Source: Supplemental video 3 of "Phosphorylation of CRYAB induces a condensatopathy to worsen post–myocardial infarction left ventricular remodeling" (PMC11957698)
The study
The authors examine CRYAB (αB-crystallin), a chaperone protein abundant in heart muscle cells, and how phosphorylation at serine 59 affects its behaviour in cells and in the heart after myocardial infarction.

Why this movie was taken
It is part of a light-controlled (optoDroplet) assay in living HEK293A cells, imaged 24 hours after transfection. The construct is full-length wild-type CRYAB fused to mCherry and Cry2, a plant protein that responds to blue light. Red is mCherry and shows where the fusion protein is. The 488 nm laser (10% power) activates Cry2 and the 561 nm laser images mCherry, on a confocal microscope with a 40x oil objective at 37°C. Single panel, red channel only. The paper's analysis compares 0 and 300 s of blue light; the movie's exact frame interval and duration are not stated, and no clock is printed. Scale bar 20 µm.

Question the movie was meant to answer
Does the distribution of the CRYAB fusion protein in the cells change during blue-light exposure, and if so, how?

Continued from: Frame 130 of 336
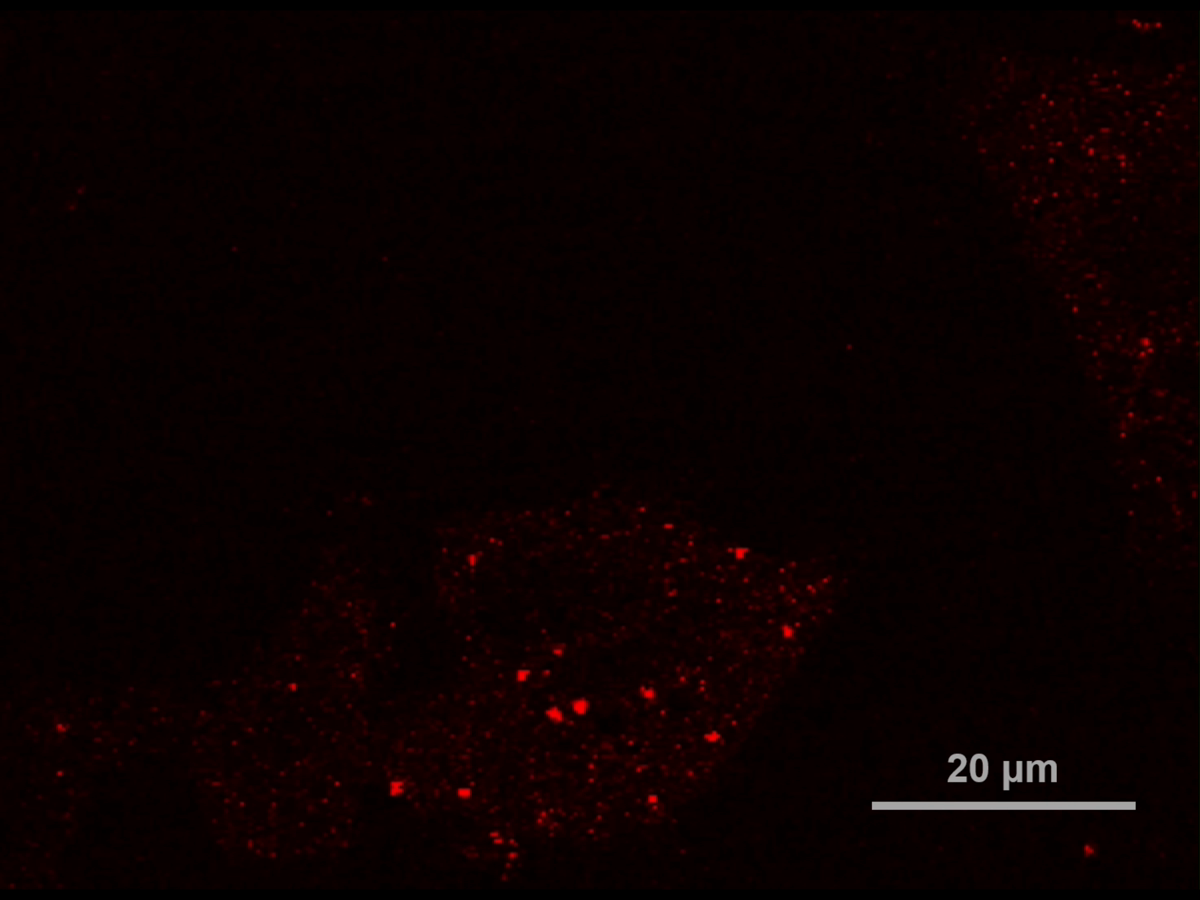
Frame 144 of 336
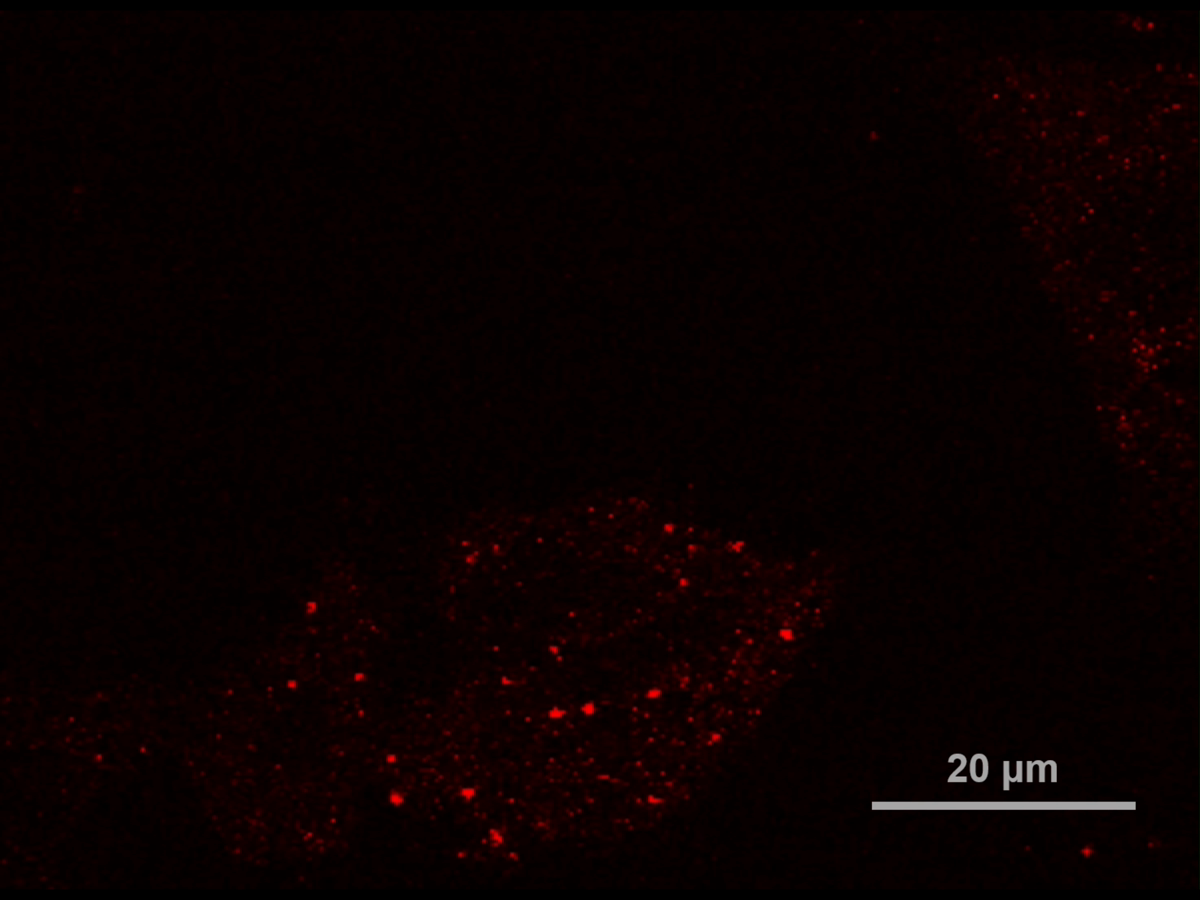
CRYAB clustering is now convincing in the fainter neighbour as well as in the central cell. The neighbour holds three distinct foci: two sharpen early, and the third, near its upper end, appears later. Light-driven Cry2 contacts therefore seem able to assemble CRYAB even in a cell with little visible fusion protein.

In the central cell, loose specks at the lower edge give way to a brighter, compact focus, the best hint here of small assemblies gathering or recruiting protein, though no merger is resolved. New foci also appear along the upper margin and beside the outer lower-edge focus. Meanwhile the third focus shrinks to a faint, flattened spot, and the older upper-margin foci weaken. Several of these changes occur in one image update, so a small focal shift probably contributes.

The lower pair separates again, from about 2 to 2.5 µm, which strengthens the case for constrained jostling. The edge cell remains finely speckled.

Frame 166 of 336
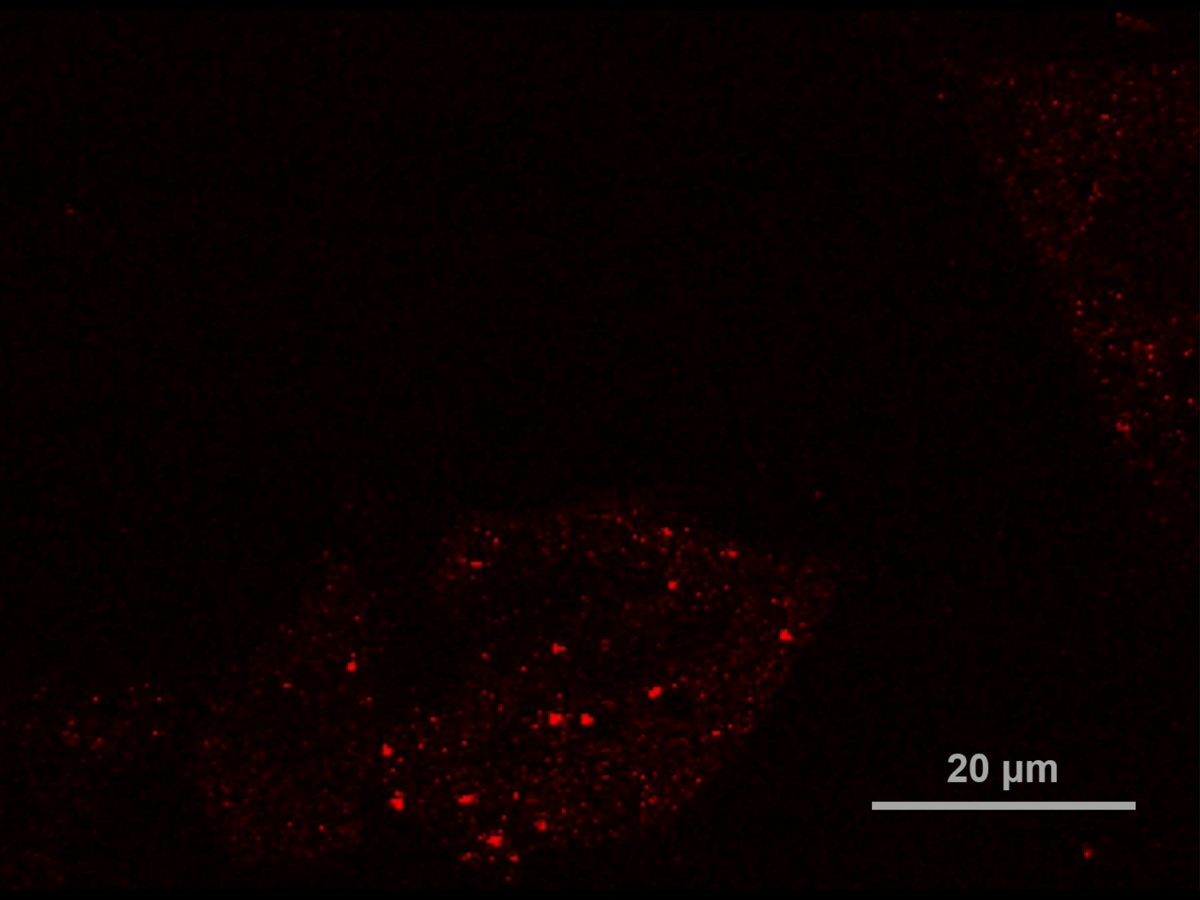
CRYAB assemblies in the central cell have reached a balance of persistence and turnover, with no net rise in number or size over this interval. The lower pair widens from about 2.5 to 3 µm, then returns to about 2.4 µm without merging, as expected if crowded cytoplasm or tethering confines it. The focus on the pair's other side and the one by the presumed nucleus also persist.

The outer lower-edge focus and its companion dim together, then recover out of step: the companion returns first, drops again and ends bright, while the outer focus recovers only gradually. Another lower-edge focus a few micrometres away stays bright throughout. Uniform focal drift does not fit that pattern, so local loosening and re-formation, or separate movement through the focal plane, is likelier. The compact lower-edge focus persists with small satellites, and another appears beside it, perhaps by local recruitment. The third focus is lost, and a focus along the lower outer margin disappears.

In the fainter neighbour, two of the three foci hold their sites through most updates, although one is weak at the end, and the upper one does not last. The edge cell still has only fine specks.

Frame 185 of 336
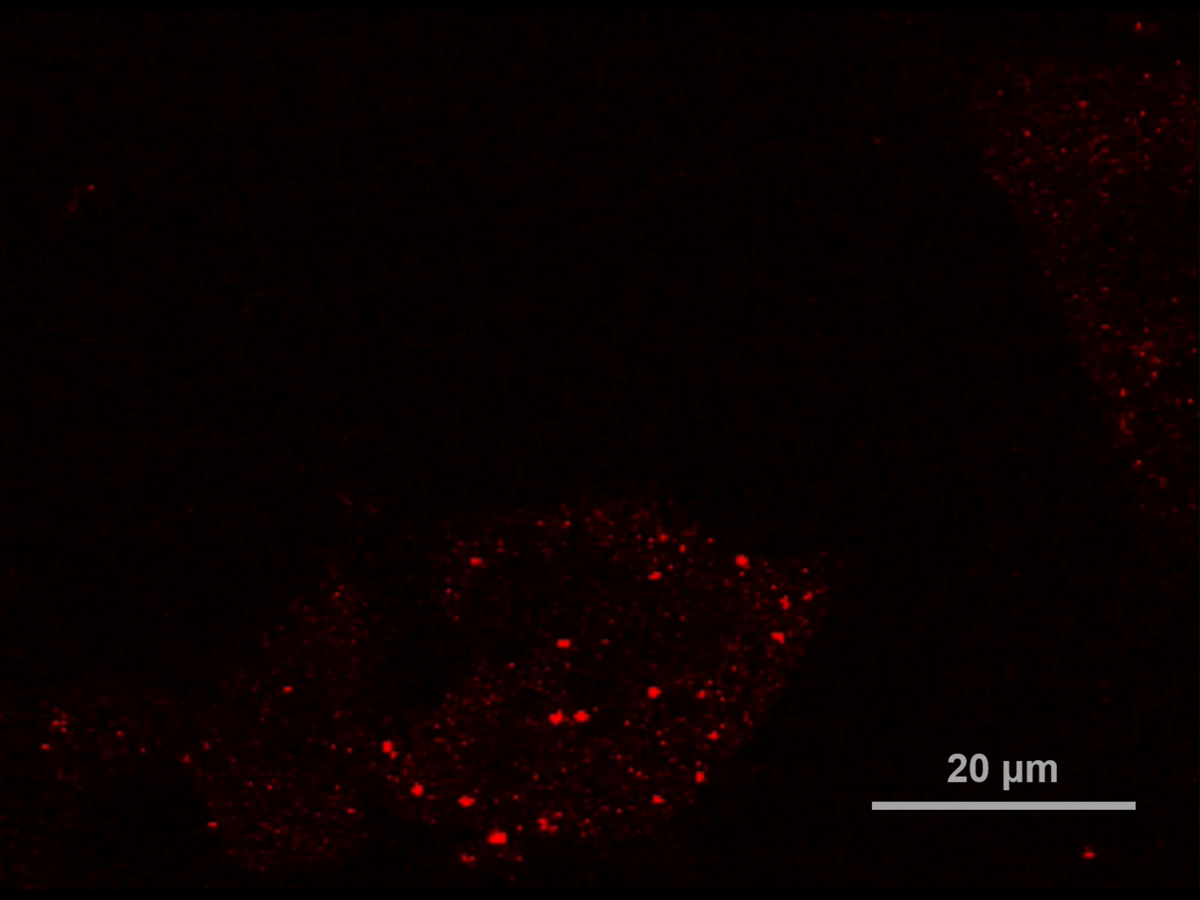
CRYAB assemblies are again becoming more numerous in the central cell, chiefly along its outer side. Two small foci join the established one there, the focus on the upper margin above them brightens, and several specks along the lower outer margin sharpen, where I had reported a loss. Continued light-driven linking of CRYAB oligomers probably contributes, although a slight tilt or focal shift could also reveal a group of foci in one region.

At the lower edge, the compact focus loosens into a cluster of specks, then ends as one bright spot. That fits small assemblies joining, but movement through the focal plane could look the same. The lower pair closes to about 1.9 µm, still unfused, and the outer lower-edge focus moves almost 2 µm inward, so tethering is not absolute.

The fainter neighbour loses its brightest focus but keeps a weaker one at a fixed site. Beyond it, in its extension or another dim cell, a compact focus brightens sharply midway and then gives way to loose specks. Assembly is therefore not confined to the central cell, but it is less lasting there. The edge cell stays finely speckled.

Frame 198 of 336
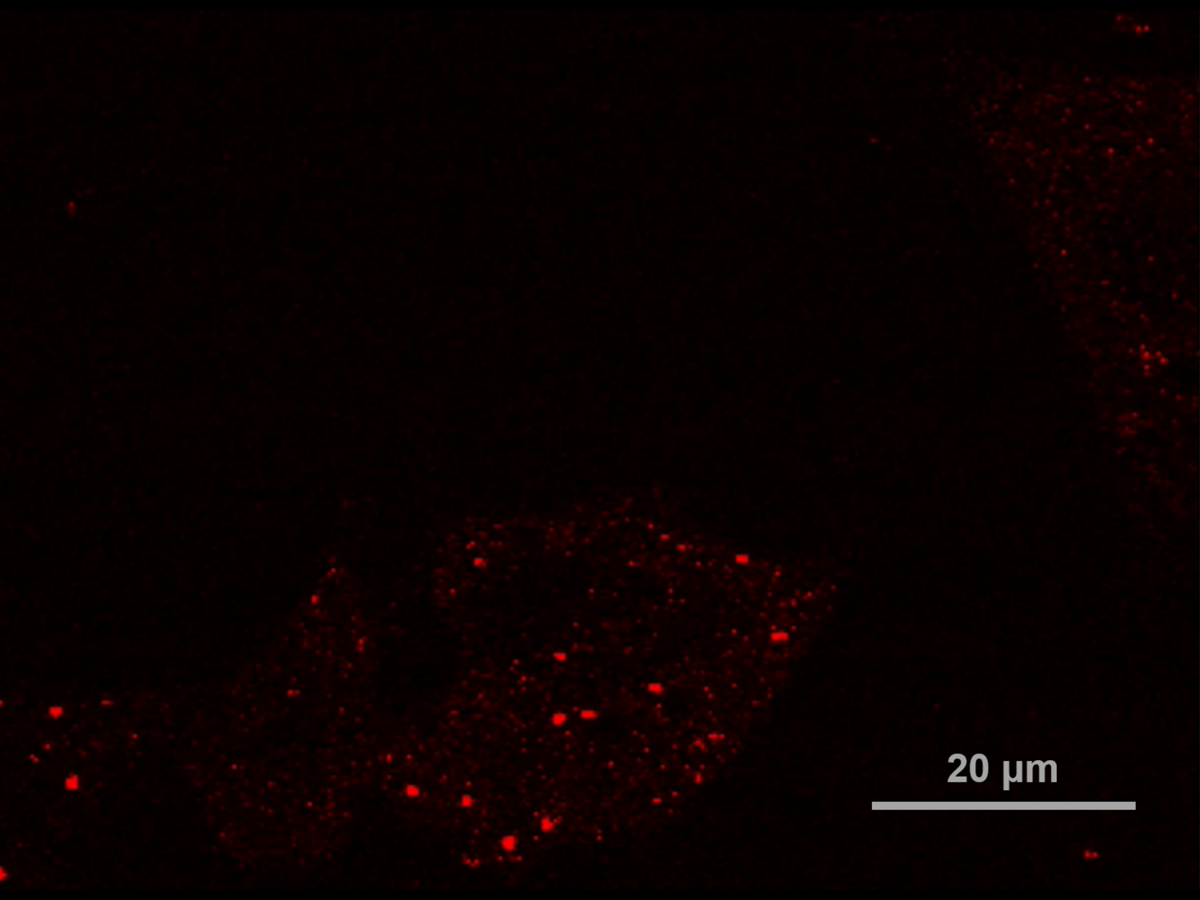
CRYAB assemblies gather beyond the fainter neighbour, away from the central cell, in either that neighbour's extension or another dim cell. Loose specks there are replaced by two bright, compact foci in one image update, and a third appears at the field's edge in the next. Light-driven linking of CRYAB oligomers could gather such specks, but the abrupt change also fits foci entering the focal plane. Either way, this dim region now holds foci as bright as those in the central cell.

In the central cell, the outer side loses two small foci while specks along its lower margin weaken, so the rise I described there was largely transient. The companion of the outer lower-edge focus shrinks to a speck, whereas that focus itself stays bright. Specks beside the compact lower-edge focus give way to a tighter one, perhaps by local recruitment. The lower pair reopens from about 1.9 to 2.3 µm, again without merging. The edge cell remains finely speckled.

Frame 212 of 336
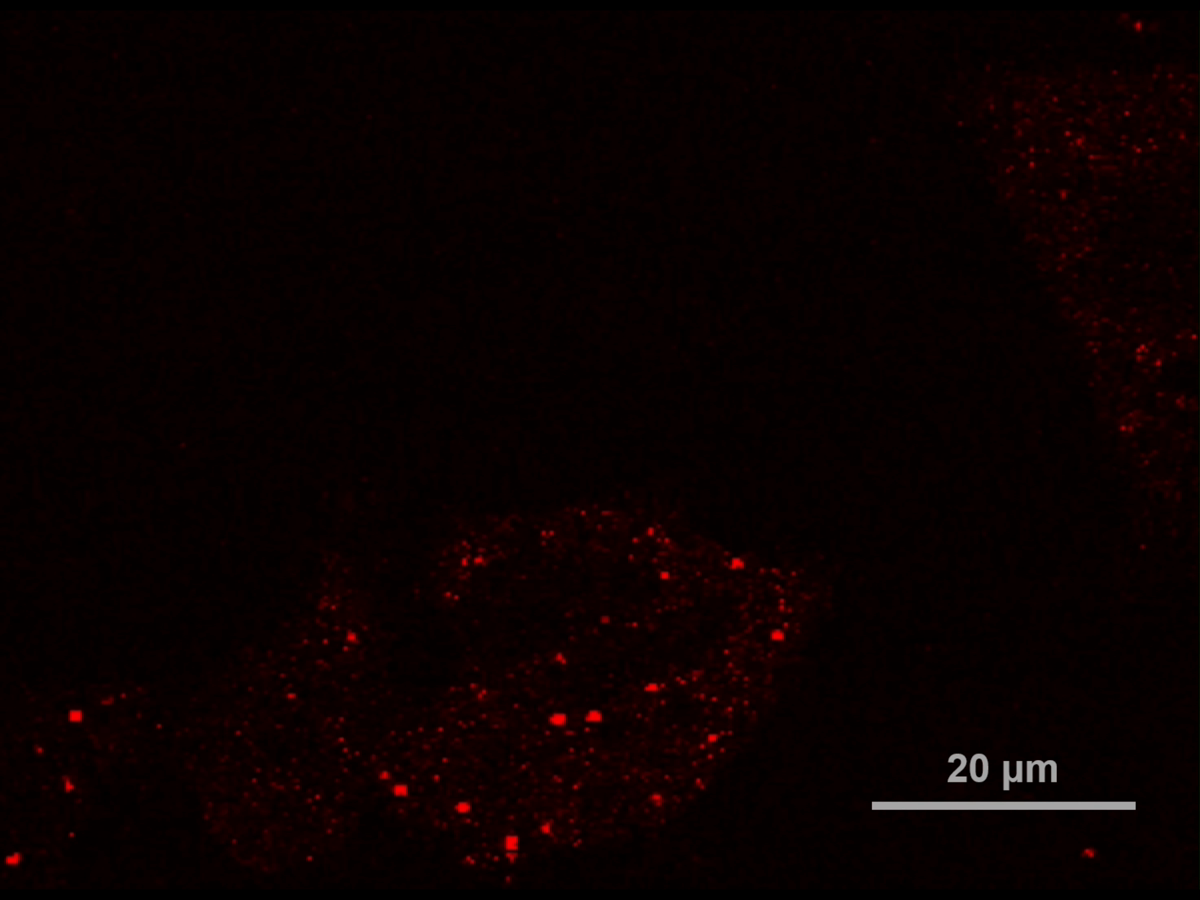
The central cell holds on to its main CRYAB assemblies, and the lower pair looks more robust: the member that had flattened is compact and bright again. Recruitment of light-linked CRYAB oligomers could do this, but both have varied this much before. The pair widens from about 2.2 to 2.7 µm, so neighbouring assemblies still show no drive to merge.

Along the lower outer margin, loose specks give way to a few tighter foci, two of which remain but are weaker by the end. A small companion beside a lower-edge focus also appears, then dims. Local clustering that stays reversible fits, as does focal drift.

Beyond the fainter neighbour, the recently noticed foci persist. Two move about 1.5 µm while a third shrinks, so they are real mobile structures and less confined than the pair. The fainter neighbour gains one focus only at the end, while the edge cell remains finely speckled. CRYAB clustering thus continues as small, changing assemblies, without clear coarsening.

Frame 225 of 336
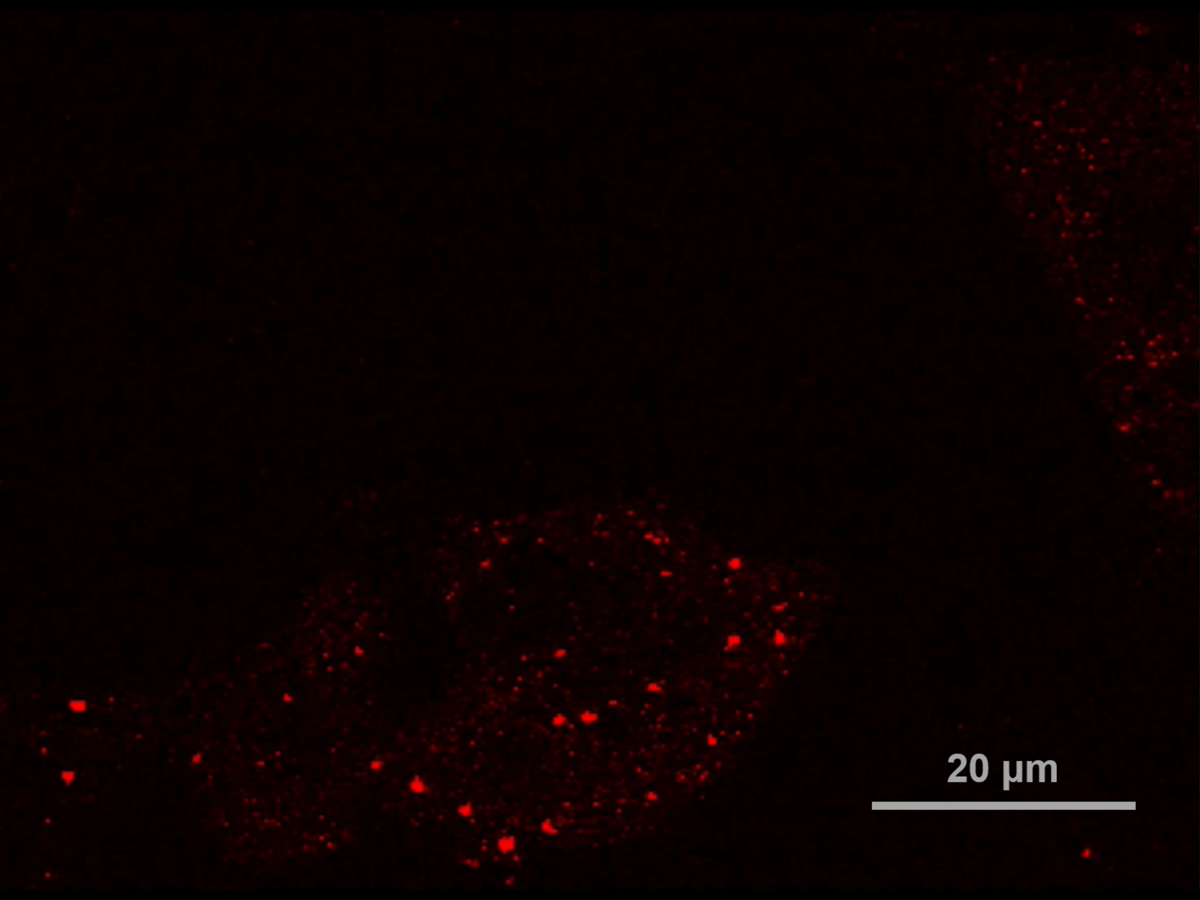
CRYAB fusion protein in the central cell gives one of the clearer hints so far of loose material compacting. On the outer side, about 3.5 µm inward from the established focus, faint specks give way to a ragged cluster and then to one bright, compact focus. Light-linked CRYAB oligomers probably gather there, though entry into the focal plane could produce the same sequence. The outer lower-edge focus also breaks into a ragged patch in the same image update and then looks compact again, so movement or focus may explain part of both changes.

That focus shifts about 1.3 µm inward while its small companion sharpens and separates from it, from about 1.7 to 3.6 µm. The lower pair instead closes from about 2.7 to 2.2 µm without merging. Proximity still does not lead to fusion.

Beyond the fainter neighbour, two foci persist while the one at the field's edge is lost. The fainter neighbour's focus weakens, although a small one appears at its far margin. The edge cell shows only loose specks.

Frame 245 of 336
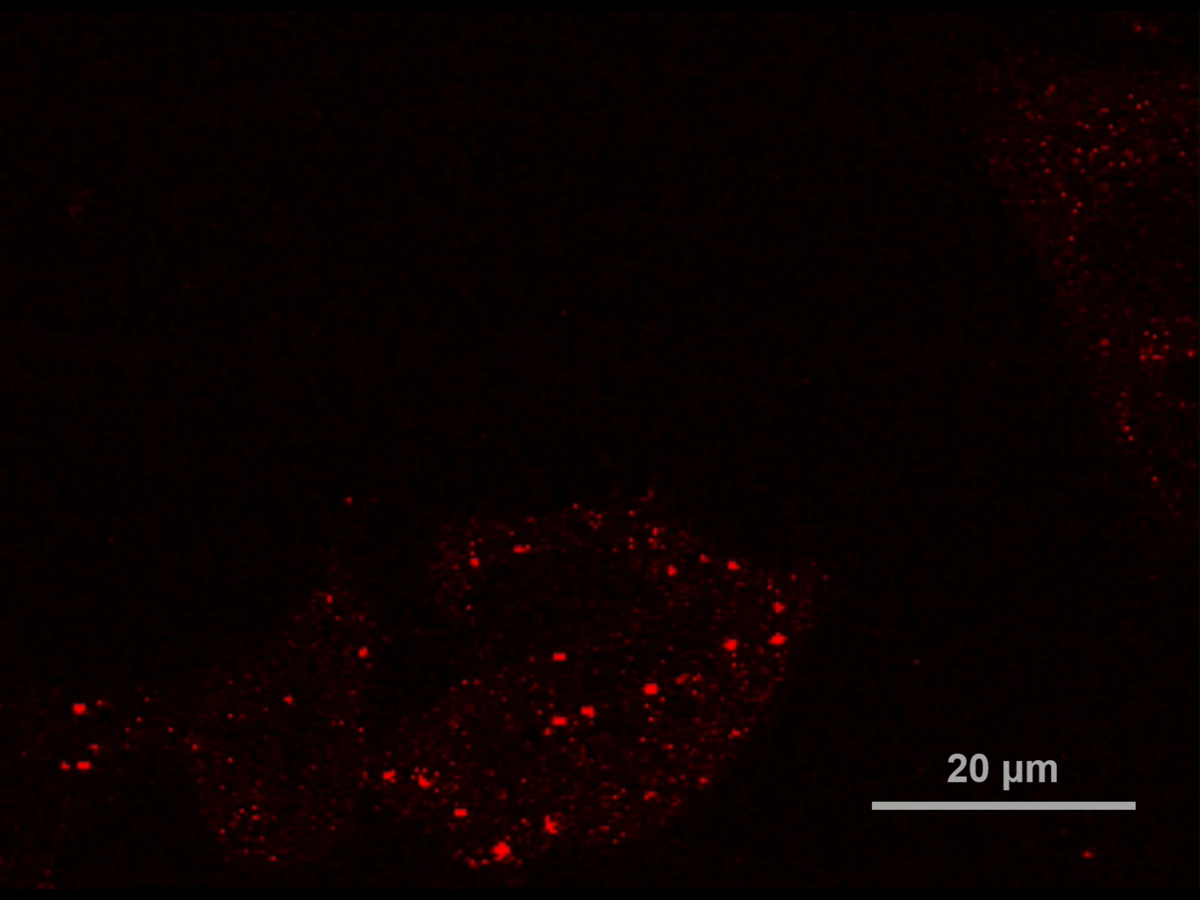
CRYAB fusion protein builds up at one established site: the focus on the far side of the lower pair goes from a small, flattened spot to a compact, brighter one over successive image updates, almost without moving. That stepwise gain in place fits recruitment of light-linked CRYAB oligomers better than a sudden entry into focus, though slow focal drift could mimic it.

The outer lower-edge focus and its companion reverse their separation, closing from about 3.5 to 2.2 µm and ending near 2.7 µm. The companion brightens as the larger focus breaks into a ragged cluster, so protein may be redistributing, but they do not fuse. The lower pair stays about 2.3 µm apart.

Small foci also sharpen along the upper margin, in the cytoplasm bordering the presumed nucleus, while the focus on the outer upper margin shrinks.

Beyond the fainter neighbour, one focus gives way to two about 1.4 µm apart, after a passing scatter of specks. The fainter neighbour keeps two foci, gains a third near its upper end that holds its site, and its far-margin one weakens; clustering there is becoming steadier. The edge cell remains finely speckled.

